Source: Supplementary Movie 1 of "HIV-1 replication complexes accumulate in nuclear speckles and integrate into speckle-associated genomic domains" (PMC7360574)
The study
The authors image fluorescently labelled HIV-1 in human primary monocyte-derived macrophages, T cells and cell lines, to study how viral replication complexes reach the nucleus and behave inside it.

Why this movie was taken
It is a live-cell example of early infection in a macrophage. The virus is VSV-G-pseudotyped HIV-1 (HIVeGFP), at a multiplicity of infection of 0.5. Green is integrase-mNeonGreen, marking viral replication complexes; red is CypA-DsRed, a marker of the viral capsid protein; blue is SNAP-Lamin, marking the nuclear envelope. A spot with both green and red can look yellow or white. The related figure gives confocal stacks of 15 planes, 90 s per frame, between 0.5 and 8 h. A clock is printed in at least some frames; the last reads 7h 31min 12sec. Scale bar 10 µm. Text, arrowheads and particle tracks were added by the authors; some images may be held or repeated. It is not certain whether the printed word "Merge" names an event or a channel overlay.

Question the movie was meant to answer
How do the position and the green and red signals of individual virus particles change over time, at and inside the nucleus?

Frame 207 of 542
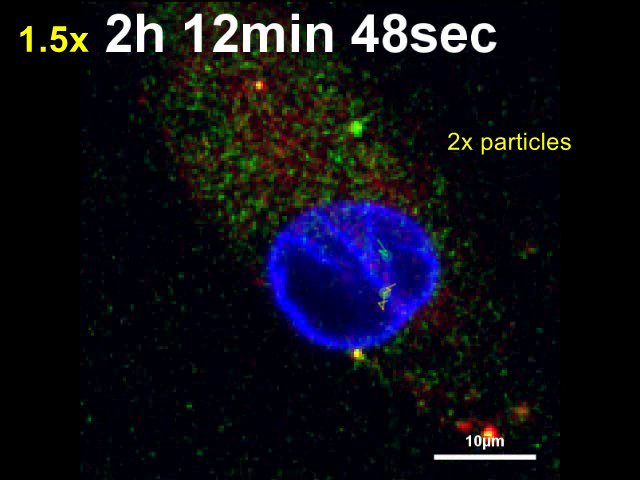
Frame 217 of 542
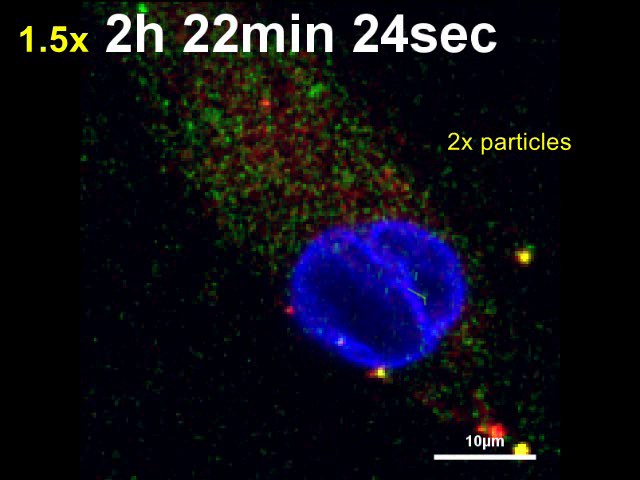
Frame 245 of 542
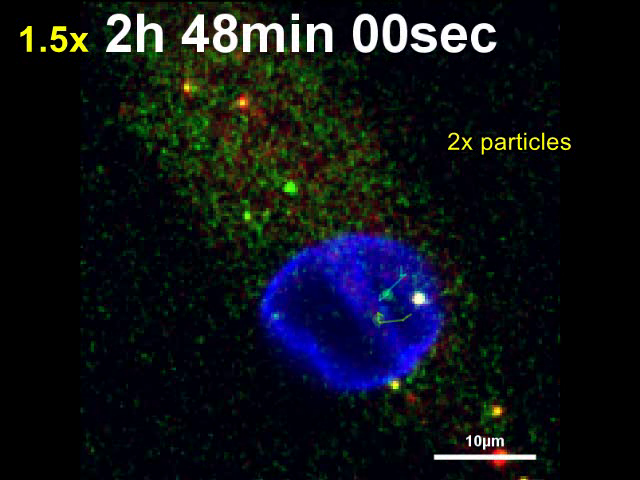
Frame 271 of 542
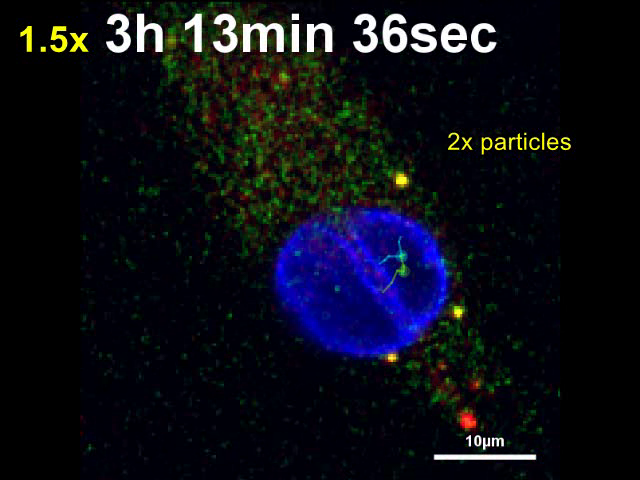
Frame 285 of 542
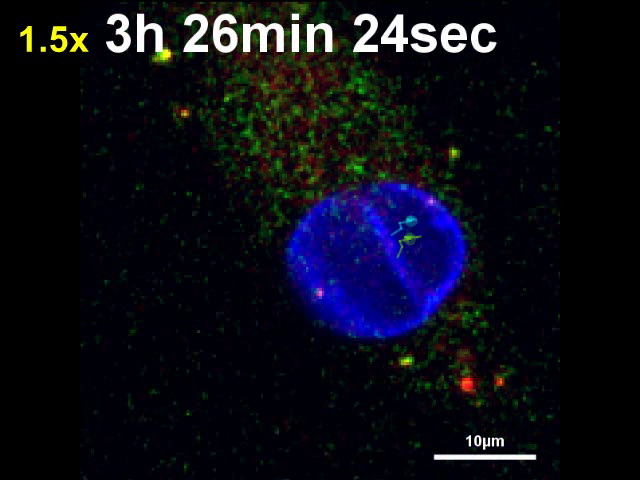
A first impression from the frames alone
The lamin creases may bound a cytoplasm-filled groove that carries capsid-bearing particles deep into the nuclear outline. Frames: between the paired lamin lines (clearest at 247-278), the strip contains stippled CypA-DsRed and integrase background like the cytoplasm, while nuclear areas on either side look dark. CypA-DsRed-bearing spots repeatedly lie on or beside creases (frames 151, 278, 340-355). The two tracked complexes lie next to this strip for about an hour. Known: nuclear envelopes can form grooves and invaginations that contain cytoplasm and pores. Inference: some spots read as being inside the nucleus may be in a groove. The groove could also bring pores close to interior chromatin, so distance from the outer rim is a poor measure of depth. Notes 9-15 treat the folds mainly as mechanical load and do not consider a route for virus.

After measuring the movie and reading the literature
A cytoplasm-filled fold cuts across an infected nucleus
In one HIV-infected human macrophage, a crease in the nuclear envelope appears to hold a strip of cytoplasm across the nuclear outline for about an hour, but virus particles were not seen to use it and were not shown to prefer it.

First, what did not hold. The idea that a groove carries virus deep into the nucleus has no direct support. Neither of the 2 tracked complexes was seen travelling in it: the first entered at the lower rim before a fold is evident, and the second docked at the upper rim near a crease and reappeared in the lobe beside it. Capsid-positive spots were not significantly enriched on lamin-rich places (14 tracks, p 0.18), although the same test found enrichment in a positive control (p 0.0004). The decisive test, inspecting unprojected planes, cannot be run on this maximum-projection movie.

What does hold is the strip, in one nucleus. With flanks matched for lamin brightness and for position along the crease, the strip had more red in 18 of 22 images from frames 207-277 and in 16 of 16 from frames 240-290 (13.9 against 5.9). Equally bright rim facing the empty side had half the red of the fold in 27 of 27 images, so lamin light leaking into red is not the cause. A notch at the rim in frame 217 looks like the mouth of the fold.

Several measurements limit this. Earlier creases fail the matched test (1 of 5 and 6 of 11 images). Lamin ridges hold less red than equally bright non-ridge areas in 23 of 27 images. The trough between twin lines exceeds both lines in only 6 of 19 pairs, mostly late, narrow ones. Green is weak. Some of the broad stippling is therefore probably cytoplasm lying over the nucleus, as seen in Movie 6 without a crease. I put a real cytoplasm-filled cleft at about 70%; what made the fold, and whether infection matters, is untested.

Movie 2 shows a second macrophage with a weakly red indentation, and its tracked particle docks on the opposite side.

The tracked complexes lie next to the strip, in lamin-poor space, at frames 260-300. The paper does not mention folds, and Supplementary Fig. 1 shows none. Fig. 1b does plot lamin returning on the first particle at about 1.7-3.2 h, without comment; brushing a fold wall would fit (inference).

Virus-bearing endosomes entering envelope invaginations have been reported in HeLa and T cells (PMC10415338), and nuclear folds are a recognised class (PMC9243388). What is left as new is a live example in one macrophage, plus a caution: in a folded nucleus, distance from the projected rim is a poor measure of depth.

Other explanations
1. Cytoplasm above or below a tilted or dented nucleus, added by projection without a deep cleft (~25%). For: maximum projection; perinuclear signal overlies a crease-free nucleus in Movie 6; red also follows non-ridge lamin-bright patches. Against: strip exceeds position-matched flanks, 16 of 16 at f240-290, also in the half far from the main cytoplasm.
2. Lamin bleed-through (~3%). Against: matched rim has half the red, 27 of 27.
3. Compression, overlay or held frames (~2%). One image per hold used and overlays masked.
4. Tracked complexes lie inside the groove (separate claim, ~5%). For: Fig. 1b lamin returns at about 1.7-3.2 h, peaks ~30-55% of initial, with CDR peaks up to ~30%; fold-edge overlap at f200-207. Against: brief; later in the lamin-poor lobe; authors tracked single Z-sections.
5. Spots inside the outline are cytoplasmic particles over the nucleus, unrelated to the fold (plausible for several): a bright white spot within the outline at f240-254 is followed by a similar one at the rim by f257-267; identity across frames is not proven.

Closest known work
Nearest: PMC10415338 (opened in passages): VSV-G-pseudotyped HIV-1 in HeLa and native-Env HIV-1 in activated T cells induce type II nuclear envelope invaginations that virus-bearing Rab7 late endosomes enter. Same: cytoplasm-containing infolding and HIV-1. Differs: narrow invaginations, other cells, particle entry shown. Left as new here: only a live example of a wide, transient fold in one infected macrophage, without particle traffic.
PMC9243388 (opened in passages): review that classes nuclear folds as surface clefts, apart from nucleoplasmic reticulum; the structure is a known kind.
PMC6400501 (opened in passages): HIV-1 import in macrophages via pores and CPSF6; no fold passage returned.
PMC5362417 (not opened; abstract): vesicle cargo in envelope invaginations.
PMC9376816 (not opened; abstract): deep nuclear invaginations around obstacles.

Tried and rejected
Particle enrichment: a detection-level ridge test gave z 3-4 but counts particles repeatedly and includes spot light. A first per-track test had a masking error in its lamin arm. The repaired test, with a wider ring and a positive control, was not significant.
Bright-vs-dark interior contrast is positive in all periods and so not specific; replaced by the matched strip-vs-flank test.
Ridge-vs-non-ridge matched test came out against red on the ridges and is reported.
Red-to-lamin peak offset was unreliable when the red maximum fell at the rim. The first rim control was not brightness-matched; replaced in a check.
Literature search on grooves and microtubule centres gave nothing relevant.

